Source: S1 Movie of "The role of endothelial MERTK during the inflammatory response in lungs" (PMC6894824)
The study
The authors ask what the receptor tyrosine kinase MERTK does in lung endothelial cells during inflammation, using siRNA knockdown in cultured human lung microvascular endothelial cells and knockout mice with acute pneumonia.

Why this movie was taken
It is the representative example of the live neutrophil transendothelial migration assay. siRNA-treated endothelial cells were replated at confluent density on fibronectin-coated glass-bottom dishes and treated with TNFα (10 ng/mL) for 18-20 h; they form the image background. Freshly isolated human neutrophils were added on top and imaged for 30 min, every 15-30 s. Single panel, transmitted light (the paper says phase contrast; the frames have a shaded-relief look), no fluorescent marker. The printed clock, apparently min:s, runs from 12:15 to 24:45 over 51 frames, about 15 s apart. No scale bar is visible. Neither the caption nor the frames say whether the endothelial cells had control or MERTK siRNA.

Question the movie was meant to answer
How do the neutrophils behave on the endothelial monolayer over time, and do their position, shape or optical appearance change?

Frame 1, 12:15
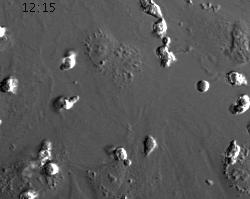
Human neutrophils are interacting with a lung microvascular endothelial monolayer that has been inflamed with TNFα. In other work, such treatment makes endothelium display E-selectin, ICAM-1 and VCAM-1 and present chemokines such as IL-8. Neutrophils respond by engaging their β2 integrins, polarising through actin assembly, crawling, and squeezing through the monolayer, mostly at cell-cell junctions. The assay asks whether endothelial MERTK alters that last step, but the siRNA given to these cells is not stated, so this movie alone cannot show its effect.

The endothelial cells are spread so thin that mainly their thicker, granule-rich central regions stand out, while most borders are hard to trace. The neutrophils sit as compact, high-relief bodies, consistent with cells still largely above the endothelium. By the 12:15 clock time they are in mixed states: one is smooth and spherical, probably not yet polarised, whereas many are irregular or elongated with protrusions, as expected of activated, adherent cells. Several touch in a chain, perhaps clustering at a favourable site. A smoother, tapered cell below the centre could be flattening or polarising. In other work, adherent neutrophils look bright and transmigrated ones flat and grey (PMC7911467, PMC7888707). A low-relief, granular patch at upper right could be such a cell or a piece of endothelium; one frame cannot tell.

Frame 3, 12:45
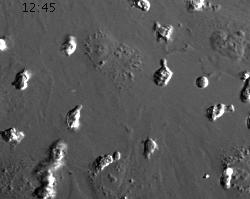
Most neutrophils are crawling over the inflamed endothelium, many covering about a body length or more in 30 s, so the earlier chain was a transient contact: its members have separated. Several cells trail a narrow knob behind the advancing body, including the lowest chain member and cells near the right and lower centre. These knobs are probably uropods, rears that in other work are retracted by RhoA-driven myosin contraction (PMC3808352) while Rac-driven actin pushes the front and β2 integrins provide grip. The cells head in different directions, which argues against passive drift and suggests local searching. The spherical cell shifts only slightly and stays unpolarised, and the tapered cell reshapes almost in place.

The low-relief, granular patch at upper right is a motile cell rather than endothelium, because it shifts and spreads from a narrow to a broad shape within seconds. It is probably a neutrophil that had already flattened beneath the monolayer before the movie began, so its crossing was not seen.

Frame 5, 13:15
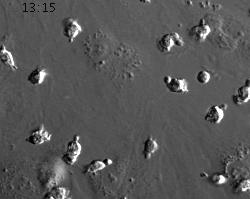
The neutrophils keep searching the apical surface of the endothelium, and their movement now supports reading the knobs as uropods. The cell heading down on the left keeps its knob at its upper end, while the cell in the lower centre moves away from its knob. Right of centre, a neutrophil puts out a thin rounded lobe to one side at 13:00, then moves that way by 13:15 with its knob behind. The front probably sets the new direction through local actin-driven protrusion, with the contractile rear swinging into line.

The tapered and spherical cells stay almost in place. No high-relief neutrophil becomes flat, so I see no crossing. The low-relief cell at upper right spreads and thins further as another neutrophil reaches its edge. This fits a subendothelial position, but a cell flattened on top remains possible. The hazy neutrophil at lower left has gone out of focus, so it is probably raised and loosely attached, and its fading should not be read as transmigration.

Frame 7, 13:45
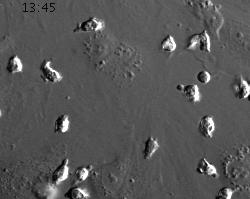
The neutrophils keep steering by competing protrusions and then retracting their rears. The uppermost crawling cell on the left has two lobes by 13:30; by 13:45 it has moved along the right-hand one, trailing a thin tail. One front probably won the contest for Rac-driven actin assembly. The neutrophil at middle left stretches into a rod by 13:30 and is shorter and further along by 13:45, as expected when myosin pulls in the rear after the front gains grip.

The lower-right neutrophil reaches a small round body that lay free beside it at 13:15 and that is not a knob of its own; by 13:30 the cell covers its site. Not every bead next to a neutrophil is therefore a uropod.

The low-relief cell at upper right gathers into a curved sheet and moves upward, confirming that it is motile. Its flatness still suggests, without proving, a position beneath the endothelium. Faint thin margins beside two neighbouring neutrophils could be lamellae or endothelial edges. The spherical cell stays put and the tapered cell narrows in place; I see no completed crossing.

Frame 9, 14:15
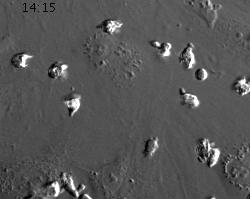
The neutrophils keep crawling while losing and rebuilding contact with the endothelium. The leftmost cell rounds into a compact, hazy body at 14:00, then by 14:15 is back in focus with a pointed protrusion; it probably lifted partly and re-gripped through its integrins. Its loss of focus was reversible, so it was not transmigration.

The middle-left neutrophil advances upward behind a low, blurred front and trails a narrow tail, a clear front-rear axis. Right of centre, one cell's body moves down while its knob stays nearly in place, as expected of a uropod still attached at the rear. The two lower-right neutrophils meet end to end, then lie side by side, probably a chance encounter or a shared attractive site.

The flat cell at upper right draws in its lower edge to a point as it moves upward, like tail retraction; its depth remains unproven. The faint margins near its neighbours fade as those neutrophils move, favouring lamellae. The spherical and tapered cells barely travel, and I see no completed crossing.

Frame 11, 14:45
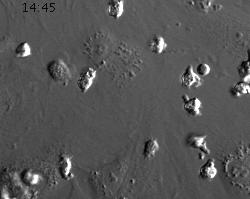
One neutrophil, between the leftmost cell and the middle-left crawler, has probably crossed beneath the endothelium, or is most of the way through. It is compact and high-relief at 14:15, a broad low oval by 14:30, and a flatter, granular sheet by 14:45, almost without travelling. Its contrast falls by about half in the first 15 s, while that of the spherical cell does not change, so this is not a focus shift. In other work this change from bright to flat and grey is how completed transmigration is scored (PMC7888707, PMC7911467): squeezing under the monolayer presses the cell flat. No junctional gap is resolved, so firm spreading on top is not excluded. A small body at its lower edge had been lying free nearby and is not part of the cell.

The upper-centre cell draws in its knob by 14:30, consistent with myosin-driven rear retraction. Right of centre, a neutrophil touches the spherical cell, which ends slightly displaced, probably nudged and weakly attached. The lower-right pair separates, so that contact was transient. The flat upper-right cell pulls in its tail and largely leaves view; the tapered cell stays put.

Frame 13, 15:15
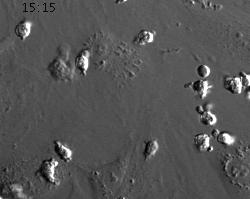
The neutrophil that flattened near the leftmost cell stays flat and begins to spread, as expected of a cell passing or already beneath the endothelium. Its granular body stays in place and keeps its low relief, while a smooth, blurred lobe extends from its upper side from 15:00. The lobe could be a pseudopod spreading under the monolayer or a part still above it, so crossing remains unproven. The crawler moving up beside it keeps high relief, again arguing against a general focus change.

The hazy lower-left neutrophil comes into focus at 15:00 and elongates as it advances, so it probably re-gripped through its integrins; its haze was not transmigration.

Right of centre, two neutrophils move downward and rightward with knobs trailing, as uropods should. The lower-right neutrophil apparently jumps about two body lengths, knob-first, in the 15 s to 15:00, farther than its neighbours crawl in that time. It may have come loose and been carried, so this step says little about polarity. It briefly sits beside its neighbour, then heads right with the knob behind it. The spherical and tapered cells stay put.

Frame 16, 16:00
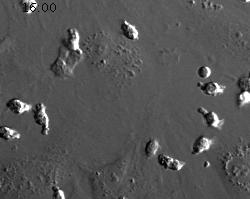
The flattened neutrophil is now spreading as a thin sheet, which strengthens the case that it is crawling beneath the endothelium. Its blurred lobe becomes a clear, angular film with sharp margins by 15:45, linked to the granular body, so the lobe is better read as a lamella than as a part still above the monolayer. The neighbouring crawler moves onto its upper edge and keeps full relief, as if at a higher level, though one cell climbing over another on top would look similar.

The lower-right neutrophil lets go of a small round body as it moves away to the left. A free body of the same size lay in this area before any neutrophil touched it, so this is probably debris that was picked up and dropped, not a membrane fragment the cell shed. Its partner blurs at 15:45 and is back in focus by 16:00, so it probably lifted and re-gripped.

Right of centre, two neutrophils push ragged fronts rightward with knobs trailing. At lower left, one cell splits into two fronts, then follows the left one upward. The spherical and tapered cells stay put.

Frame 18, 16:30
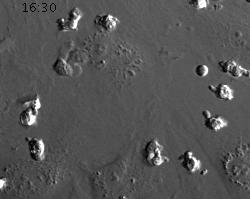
The flat neutrophil beneath the departing crawler keeps its low relief and rearranges its lobes, which supports a subendothelial position. The crawler moves up and away, briefly joined to it by a thin strand at 16:15. By 16:30 the flat cell has an oval granular body, a narrow upper arm and rounded lobes toward the granular endothelial centre. It is probably probing several directions through actin-driven protrusion, although spreading on top is not excluded.

Right of centre, two neutrophils advance rightward with uropods trailing. The lower one's knob lags as its body turns, as expected of a rear that still grips.

The lower-centre crawler continues leftward on the path it has held since 15:15 and comes to overlap the tapered cell, so their merged outline is not evidence of spreading or crossing. At lower left, a neutrophil extends a broad front at 16:15, then compacts behind it with a short tail. The small free body shifts position, so it is only loosely attached. The spherical cell stays unpolarised, and I see no new crossing.

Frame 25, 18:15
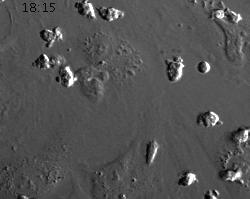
Two low-relief neutrophils are now migrating across the field, the strongest support yet for subendothelial crawling. The flat cell beside the granular endothelial centre extends lobes down and to the right, and its granular body follows after 17:15, so that by 18:15 the whole cell has moved beyond its old site while staying flat. At upper right, a similar cell, perhaps the one that left view earlier, spreads as a broad film at 17:15, then elongates downward into a strip. High-relief crawlers overlap the first cell and reach the upper end of the second without either gaining relief, as expected of cells on different levels. Only the first cell's flattening was recorded, and no gap in the monolayer is resolved for either.

The crawler leaves the tapered cell by 17:00; that cell narrows in place, so their overlap was no crossing. Right of centre, one neutrophil blurs on meeting its neighbour, probably lifting over it. Another stretches into an S beside the unpolarised spherical cell, then compacts by 18:15, probably retracting its rear. On the left, a neutrophil shows a dim granular lobe, too brief to interpret.

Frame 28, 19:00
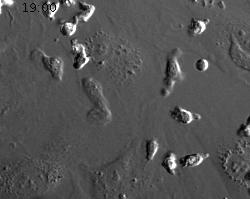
Another neutrophil, on the left, is probably passing beneath the endothelium, and it shows the clearest sequence so far. Its dim granular lobe, which I had called too brief to interpret, now looks like the part that crossed first: a flat part joined to a raised body is how neutrophils caught midway look in other work (PMC7888707). By 18:30 the high-relief body has given way to a broader granular one, and by 18:45 most of the cell is flatter, tapering to a narrow tail on the side where the body had stood. This fits a front pulling the body under and the rear following last, though no junctional gap is resolved.

The neutrophil beside the spherical cell puts out a smooth, blurred lobe at 18:30, then elongates with lobes at both ends, one ending in a knob. Its main body keeps most of its relief, so at most its lobes are probing beneath the monolayer. Nearby crawlers keep full relief, arguing against a focus change.

The central flat neutrophil stretches downward and spreads a curved lamella at its front. Three high-relief cells at lower right crawl leftward, two with uropods clearly trailing by 19:00. The spherical and tapered cells hardly travel.

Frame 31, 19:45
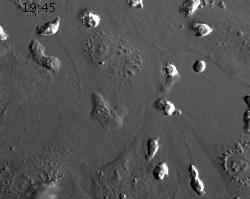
The neutrophil beside the spherical cell probed without passing underneath. It stays elongated through 19:30 with a strong edge and most of its relief, then by 19:45 is a compact, high-relief granular body with only a blurred arm below. Most likely it retracted its protrusions, either from a shallow probe between endothelial cells or from spreading on top.

The left flat neutrophil stays thin and loses a little more relief by 19:30. What I called its tail broadens into a film by 19:15 and fills with granular cytoplasm by 19:30, so it now looks more like an actin-driven lobe than a trailing rear. A crawler near its upper end keeps full relief, so a subendothelial position remains likely. The central flat cell moves downward, broadening its front, and the upper-right one leaves view.

Right of centre, a crawler moves up and left with its uropod trailing. A hazy, probably raised body enters at lower left. The spherical and tapered cells barely move.

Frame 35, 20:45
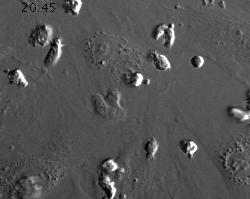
The left flat neutrophil has returned to a compact, crawling form after about a minute of thin, flat spreading. At 20:00 a raised, high-contrast body stands beside a fading thin remnant, by 20:15 the cell is compact, and by 20:45 it elongates upward. The same two-part appearance marked its flattening, so it may have come back up through the monolayer after crossing or partly crossing; neutrophils make such reverse passages in other work (PMC4504024). Contraction of a cell spread on top would look similar, and no gap is seen.

The central flat neutrophil remains low-relief but stops advancing. Its front curls into a second arm, giving a V shape by 20:45, so protrusion is being redirected while the older arm persists. It remains the best subendothelial candidate.

The cell beside the spherical neutrophil loses its blurred arm by 20:15, supporting an aborted probe. Its neighbour crawls up and left, gathering separate rear lobes into one trailing uropod. The tapered cell shortens in place; the hazy lower-left body sharpens, probably settling closer to the endothelium.

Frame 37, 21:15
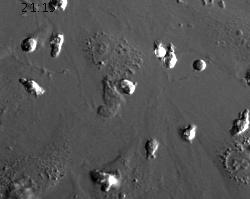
The central flat neutrophil is reversing its polarity while staying thin. By 21:00 its left arm has shortened to a rounded lobe and granular cytoplasm fills the upper arm, which by 21:15 extends toward the granular endothelial centre. Actin assembly probably now favours this arm while contraction withdraws the older one. A crawler touching its edge keeps full relief, so a subendothelial position remains plausible but unproven.

At upper left, a neutrophil already broad and granular at 20:45 puts out a hazy lobe at 21:00, then rounds up nearby by 21:15, a brief broadening that never reached the thin form of the central cell. Its neighbour, formerly the flat left cell, stays high-relief, so that recovery has lasted.

Two neutrophils right of the granular centre come into contact, one moving downward with its knob trailing. At lower right, one forks at 21:00, then compacts further upward. The lower-centre pair merges into a blurred, raised clump, probably one cell climbing over the other. The lower-left body blurs again, so my suggestion that it was settling was premature. The spherical and tapered cells barely travel.

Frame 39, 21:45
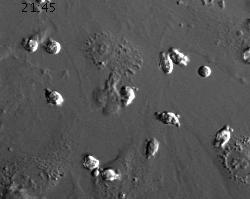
The central flat neutrophil has not completed the polarity reversal I described. Its upper arm still points toward the granular endothelial centre, but by 21:45 it has narrowed while a broad, smooth film has spread from the opposite side. Actin assembly probably switched back to a new lamella before the upper arm could pull the body along. The film holds few granules, as expected of an actin-rich protrusion. The crawler beside it keeps full relief, so a subendothelial position stays plausible but unproven.

The lower-centre clump resolves into two intact, sharp neutrophils joined by a small round body, perhaps a uropod, so their overlap was transient. On the left and at lower right, crawlers advance with knobs trailing. Right of centre, one broadens into two lobes at 21:30, then elongates after moving up and left. At upper left, an elongated cell rounds up, probably withdrawing its protrusions. The spherical cell shifts about half its diameter without polarising, consistent with weak attachment. I see no new crossing.

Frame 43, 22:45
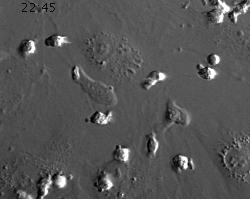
The central flat neutrophil has abandoned both competing protrusions and built one axis. By 22:00 it gathers into a granular oval, then elongates up and left into a smooth-edged strip by 22:30. At 22:45 its leading tip turns compact and high-relief while the rest stays thin. The tip may be emerging through the monolayer onto the apical side, or only thickening as it contracts; no gap is resolved. The crawler beside it leaves downward at full relief.

Right of centre, another neutrophil becomes a transmigration candidate: it rounds up by 22:00, loses relief by 22:15, and by 22:45 is a thin sheet with a broad lamella and a narrow tail. Earlier flattenings reversed, so crossing is unproven, though neighbours keep their relief.

A crawler contacts the spherical cell, which shifts about one diameter without polarising, consistent with being pushed and weakly attached. At lower right, a crawler moving left draws in a long tail after 22:30, probably by myosin contraction. The tapered cell stays put.

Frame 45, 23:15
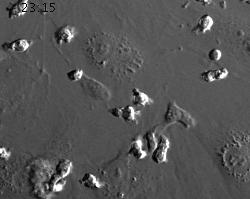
The central flat neutrophil is probably climbing back up through the endothelium, the best candidate yet for reverse transmigration. Its high-relief tip grows into a compact body by 23:15 while the thin sheet behind it shrinks and narrows, as if cytoplasm were being drawn into the tip. The boundary between them is abrupt and the tip hardly travels, as expected if the cell is being pulled through a fixed opening. This favours emergence over simple thickening, but no gap is resolved, and contraction of a cell spread on top is still possible.

The transmigration candidate right of centre stays thin and pushes a lobe down and to the right while its narrow tail persists, so its flattening has not reversed. Two crawlers come to flank the tapered cell at full relief, and it stays put. At lower left, a blurred neutrophil becomes a broad, hazy granular patch, either spreading or still raised out of focus. Beside the unpolarised spherical cell, a neutrophil compacts, then elongates into two lobes, moving away.

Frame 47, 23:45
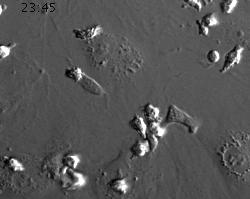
The central flat neutrophil is still drawing itself into its raised end, which strengthens the reverse-transmigration reading. The thin sheet shortens and narrows to a pointed trailing tip, while the compact body grows more ruffled and extends away from it. The junction between them barely moves, as expected of cytoplasm pulled through a fixed opening, though no gap is resolved and contraction on top remains possible.

The candidate right of centre stays thin for another 30 s, by the usual criterion a transmigrated cell. It draws in much of its narrow tail, sharpens its concave edge and thickens into a small knob at the far end. Its near edge stays where it was, so it is lengthening that way and has not yet travelled.

Two central crawlers move down and join the neutrophils around the tapered cell, forming a five-cell cluster at full relief. Neutrophils elsewhere recruit one another with leukotriene B4, but a favoured site or chance would also fit. One flanking cell climbs past the tapered cell, which persists. At lower left, the granular patch stays hazy and moves in company with blurred neutrophils, so it may be a raised cell or clump as easily as a spread one.

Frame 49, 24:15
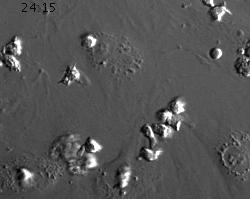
The central neutrophil has almost finished gathering into its raised end. By 24:15 its thin sheet is reduced to a faint sliver behind a ruffled, spiky, high-relief body at nearly the same place. This is what completed reverse transmigration would look like, but contraction of a cell spread on top would end the same way, and no gap is resolved.

The candidate right of centre is being covered by the arriving crawlers. Its sheet fades at 24:00 and by 24:15 only a grey, low-relief patch with one bright edge and a faint tail shows between them. It has probably begun to contract upward and left, but part of it is still flat and the rest may simply be hidden.

The cluster shifts toward that cell and loosens, while the tapered cell stays anchored below and extends a thicker upper end. At lower left, the broad, lobed granular patch moves up and right together with two high-relief neutrophils. It could be a spread neutrophil or a raised clump that they carry along; neither its depth nor its number of cells can be told. The spherical cell remains unpolarised.

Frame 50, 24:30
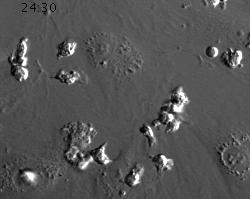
The central neutrophil stays high-relief and granular, so its recovery from flattening is lasting, but it has not finished gathering in. Its spiky body stretches sideways to a thin point, while the faint sliver on the other side persists as a thin, rounded film. The film is either an undrawn remnant or a fresh lamella. Reverse transmigration remains possible, with no gap resolved.

At lower left, the broad granular patch moves upward and its texture sharpens, so it is motile or carried; it may be a spread neutrophil or a clump, and its depth is unknown. Its neighbour pulls away down and right, drawn out into two points. A separate neutrophil over the endothelial granules blurs, probably lifting.

Right of centre, four high-relief bodies now stand where three crawlers had arrived, and only a faint tail of the flat candidate remains. It has therefore probably become compact again, though the overlap prevents certainty. One flanking cell moves up into the cluster trailing a small knob, probably its uropod, leaving the tapered cell in place. Below, a crawler pushes a broad ruffled front rightward. The spherical cell shifts slightly as a neutrophil approaches, without polarising.

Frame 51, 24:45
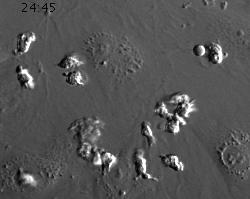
The central neutrophil pulls in its pointed side and shifts its body toward the thin film. The body covers part of the film, but the film's outer rim does not advance, so it may be a remnant that still grips as easily as a forward lamella. A small knob sits on the other side. One step of 15 s cannot show that the cell has resumed crawling; it is compact and high-relief again, and reverse transmigration remains possible but unproven.

At lower left, the granular patch shifts up and right but turns hazy, so it may be partly raised, which weakens a subendothelial reading. The lower-centre crawler extends upward behind a blurred front, while its forked rear trails thin strands, probably adhesions not yet released. Another moves right with its knob trailing.

A neutrophil moving left meets the spherical cell, which shifts about one diameter without polarising, again as if pushed. The cluster opens into a loose ring; the tapered cell stays anchored.

The movie ends with vigorous searching and with several neutrophils having flattened as transmigrating cells do. At least two have since returned to a compact form, and no junctional gap was ever resolved.

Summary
TNFα-inflamed endothelium gives neutrophils a surface they can grip. In other work, chemokines and ICAM-1 activate and engage their β2 integrins, actin pushes the front, and myosin retracts the rear. Throughout this movie (12:15-24:45), most neutrophils crawl in varied directions, often about a body length in 30 s, with forking fronts, trailing knobs that are probably uropods, and brief contacts. A few switch to a thin, low-relief form, which in this kind of assay usually marks a cell that has gone under the endothelium. One is already flat at 12:15. Another flattens between 14:15 and 14:45, spreads as a film by 16:00, and travels past the granular endothelial centre by 19:00. It redirects its protrusions (V shape at 20:45), raises a compact tip at 22:45, and is mostly compact by 24:15. Others flatten for shorter times: the left cell (18:30-19:45) is compact again by 20:15, and the cell right of centre (22:15-24:00) is probably compact by 24:30, though crawlers hide it. Several neutrophils gather around this last cell late on. A spherical cell never polarises, and a tapered cell reshapes without travelling far.

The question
Largely answered. Position and shape clearly change: compare 12:15, 14:45 and 19:00, when crawlers have moved, elongated and trailed knobs. Optical appearance also changes in some cells, from high-relief to thin and granular (14:15-14:45; 18:15-18:45; 22:00-22:45) and back (20:00; 22:45-24:15). The spherical cell's contrast stays constant throughout, so focus drift is not the cause. Other studies score the bright-to-grey change as completed transmigration (PMC7888707, PMC7911467); by that criterion at least three cells cross during the movie. The best case is the central cell, flat for about nine minutes while crawlers overlapped it at full relief. However, no junctional gap is resolved, and at least two flattenings reversed, so the cells' depth is inferred, not seen, and a count made at one moment could miss cells that come back. The movie cannot address MERTK, because the siRNA is unstated and there is no comparison.

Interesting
1. The central neutrophil may have reverse-transmigrated: its sheet drained into a raised tip across an almost fixed boundary (22:45-24:15). The left cell also returned, showing a raised body beside a thin remnant (20:00). Neutrophils pass back through endothelium in mouse venules, where leukotriene B4 promotes it (PMC4504024). Moderate confidence; contraction of a cell spread on top would look similar. Test with confocal z-stacks of labelled neutrophils and VE-cadherin, in control and MERTK-knockdown endothelium.

2. Neutrophils gathered near the cell that flattened right of centre (23:45-24:45). They may share a permissive junction or signal to one another, for example with leukotriene B4, which drives neutrophil swarming in mice and is one of several such signals in humans (PMC9576560). The clustering is clear, its cause is not, and chance is possible. Test with LTB4-receptor blockade, and by mapping cluster sites against junctions and ICAM-1.

3. Neutrophils on one monolayer behave very differently. The spherical cell never polarises; it shifts when touched, and also drifts about one diameter before any contact (12:15-14:15), so it is barely attached. The tapered cell stays anchored yet keeps reshaping. They may lack, respectively, activation and rear release. The behaviours are clear, but the causes, and even the cells' identity and viability, are guesses. Test with viability dyes, active-β2-integrin staining and myosin inhibition in normal crawlers.

